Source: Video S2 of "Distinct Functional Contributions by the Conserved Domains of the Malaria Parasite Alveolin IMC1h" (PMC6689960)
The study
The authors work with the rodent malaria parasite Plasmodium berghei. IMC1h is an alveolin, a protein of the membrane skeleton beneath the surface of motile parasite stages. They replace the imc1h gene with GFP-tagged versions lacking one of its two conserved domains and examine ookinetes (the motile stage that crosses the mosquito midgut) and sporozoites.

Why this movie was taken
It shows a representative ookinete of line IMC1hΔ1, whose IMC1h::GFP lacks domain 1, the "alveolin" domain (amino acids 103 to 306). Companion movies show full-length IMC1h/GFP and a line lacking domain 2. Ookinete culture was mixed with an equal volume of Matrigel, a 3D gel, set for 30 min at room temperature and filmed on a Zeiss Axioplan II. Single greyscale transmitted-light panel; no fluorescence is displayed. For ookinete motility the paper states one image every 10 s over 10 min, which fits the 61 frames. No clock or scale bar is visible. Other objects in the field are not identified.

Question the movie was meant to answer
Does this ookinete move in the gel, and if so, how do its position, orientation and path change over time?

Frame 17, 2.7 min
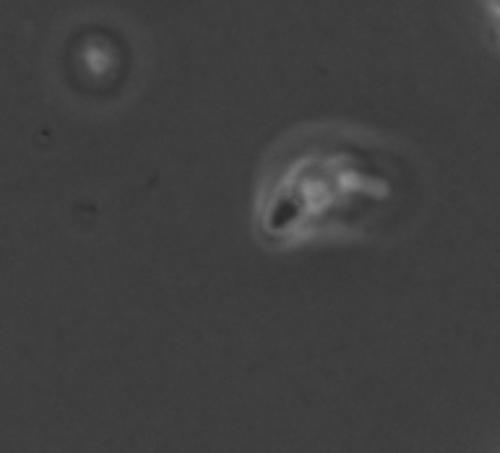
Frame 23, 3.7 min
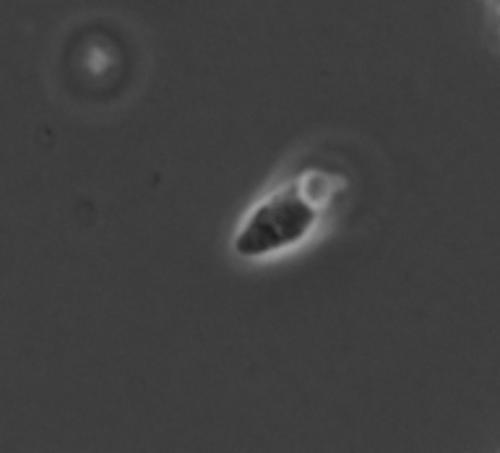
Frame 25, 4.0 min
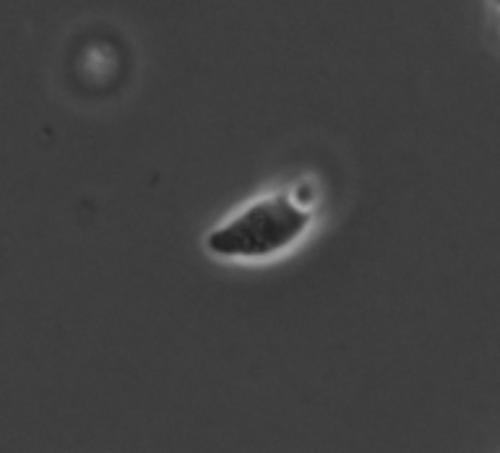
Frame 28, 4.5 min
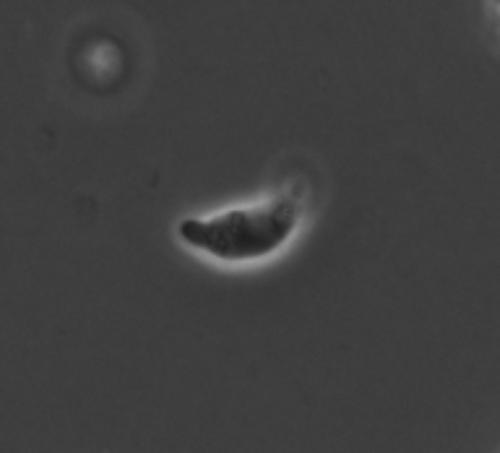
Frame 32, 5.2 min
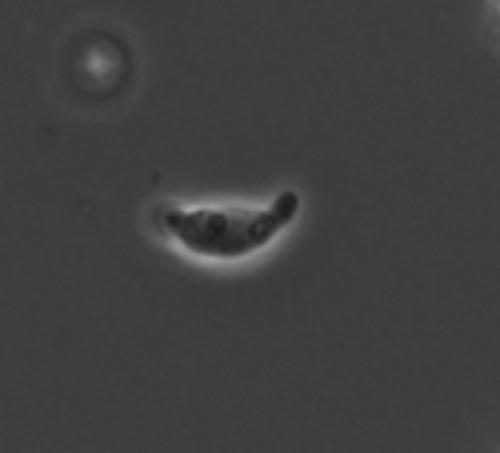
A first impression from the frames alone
Front focus alternates between successive flattened views, suggesting continuous one-way rotation rather than rocking. Seen: flattened views recur about every 2 min, but the front alternates between them. It is dark and sharp near 3.7 and 7.7 min, and pale or looped near 5.7-6.0 and 10.0 min. It therefore comes into focus about once per two bend reversals. Inference: bend reversals alone could come from rocking or side-to-side flexing. Alternation of the front's focus fits a fixed crescent turning one way, with its apical end sweeping through depth once per turn of about 4 min. This suggests part of the pitching treated as separate depth changes is tied to the roll. The rear's brief defocus at 7.3 min fits less neatly, so path depth or body twist must add something.

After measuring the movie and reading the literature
Bend flips regularly, but front focus does not
One mutant malaria ookinete flips its apparent curve about every two minutes as it glides through gel, much as a slowly rolling banana would, but its front end goes in and out of focus without keeping to that schedule, so its focus does not show that it keeps turning one way.

The decisive test, direct 3D measurement of turn direction, cannot be run on this movie. The test that can, whether front focus keeps a fixed phase with the bend, came out against the reader.

The flattened views are real. With front, mid-body and rear points placed by hand in every second frame of this one cell, the bend crosses zero at frames 11, 24, 37 and 47 and nearly again at 61. One sinusoid of 25.6 frames, about 4.3 min, explains 96% of it; one turn later the bend correlates at +0.95. Heading oscillates at nearly the same period, a quarter cycle away, as for a cell rolling along a shallow helix, or for one flexing sideways.

At the five flattened views the front does alternate, pale, dark, weakly looped, dark, pale (5 of 5). The reader saw correctly, but chance gives this once in sixteen and the middle view is marginal. Between these views the pattern fails. The front is dark at frame 29 and pale at frame 55 with the bend at the same extreme. One turn apart it correlates at -0.46, and its component at the bend period is no stronger than red noise gives (p=0.19). Front-rear contrast loops mostly one way against bend, but surrogates do as well (p=0.14). The reader named 'no stable phase' as a refuter.

Geometry does not help either. A flat crescent turning about its chord would carry both tips to the same depth, yet front and rear are unrelated (r=-0.11). Body tilt and vertical travel, perhaps with focus drift, may explain the depth changes; that is untested.

In Video S1 the crescent also reverses, at four uneven times by eye, and the front does not alternate (pale, looped, pale, partly dark). In Video S3 the nearly straight cell gives no bend to score, though its front changes focus.

Rolling is not new. The source paper says ookinetes rotate on their axis and that these mutants stay mildly helical with a smaller radius; Figure 2C includes a wavy mutant track. Kan and colleagues measured left-handed wild-type helices of 1.6 min and none in 39 IMC1h-knockout tracks, which speaks partly against regular helical motion here. What is left is one number from one cell: a bend cycle of about 4.3 min over 2.3 cycles, worth counting across many cells.

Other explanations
1. Reader's model: fixed crescent turning one way, apex sweeping through focus once per turn. For: alternation at 5 of 5 flattened views; front minus rear against bend makes a net 1.28 loops. Against: no better than phase-randomised surrogates (p=0.14; front alone 1.13, p=0.23; rear 0.17, p=0.82). Opposite front states at one bend phase (frames 29 and 55) meet the reader's own refuter. A flat crescent turning about its chord should carry both tips to the same depth, but front and rear do not covary (r=-0.11; -0.06 relative to mid-body). In an ideal helix tilt peaks at bent views, not flattened ones (geometry, inference). A weak positive link remains: bend with front r=+0.49, with front-rear +0.43. Probability that front focus is locked to roll: 0.15. One-way roll without that lock stays likely.

2. Rocking, with roll reversing. For: not excluded by one plane. Against: published chiral motion, though Kan found knockout chirality near random. Probability 0.1.

3. Side-to-side flexing without roll. For: IMC1h-null ookinetes change shape strongly, and flexing explains bend and heading. Against: does not itself explain the depth changes. Probability 0.2.

4. Focus or gel drift. For: specks change focus. Against: front and rear often change in opposite directions, which uniform drift does not give. Sole cause 0.05; contributor 0.5.

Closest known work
PMC6689960 (source, opened): nearest. Same movie; states axial rotation and mild helical motion. No period or end-focus analysis in the passages read.

PMC4286792 (Kan 2014, opened): wild-type ookinetes in 3D, left-handed helix, period 1.6 min, radius 2.2 um, pitch 12.6 um; IMC1h-KO 0 of 39 tracks helical. Differs: centroid tracks of many cells, not body bend; here 1 cell.

PMC3402405 (Volkmann 2012, opened): 84% of motile wild-type ookinetes helical, all IMC1h-KO straighter, with drastic shape changes; no roll measurement in passages read.

PMC3906025 (Toxoplasma, opened): irregular left-handed corkscrews in Matrigel; 2D helical gliding with a 180-degree rotation about the curved axis, then a flip. Different parasite.

PMC8033522 (opened): sporozoite helices in gels; no roll measurement in passages read.

Left as new: only the bend-cycle figure of about 4.3 min, in 1 cell.

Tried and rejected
Automatic mask midline broke between frames 11 and 27, where the pale rear dropped out. The first hand placement sampled the bright halo at frames 25, 39 and 45; corrected in a check. Winding of bend against front, rear and front-rear: none beats surrogates. Internal vacuoles as roll markers: not followable through a turn. Video S1 by eye: three convex-up episodes follow one another (about frames 15-19, 28-32, 40-46), separated by steep views rather than reversals, so it gives no clean half-turn clock. My earlier draft said the S1 front was pale or out of focus at each flattened view; at frame 58 it is partly dark. The bend measurement finds a strong period in the same points, so sampling in time is adequate, but contrast is only a rough, uncalibrated depth cue.

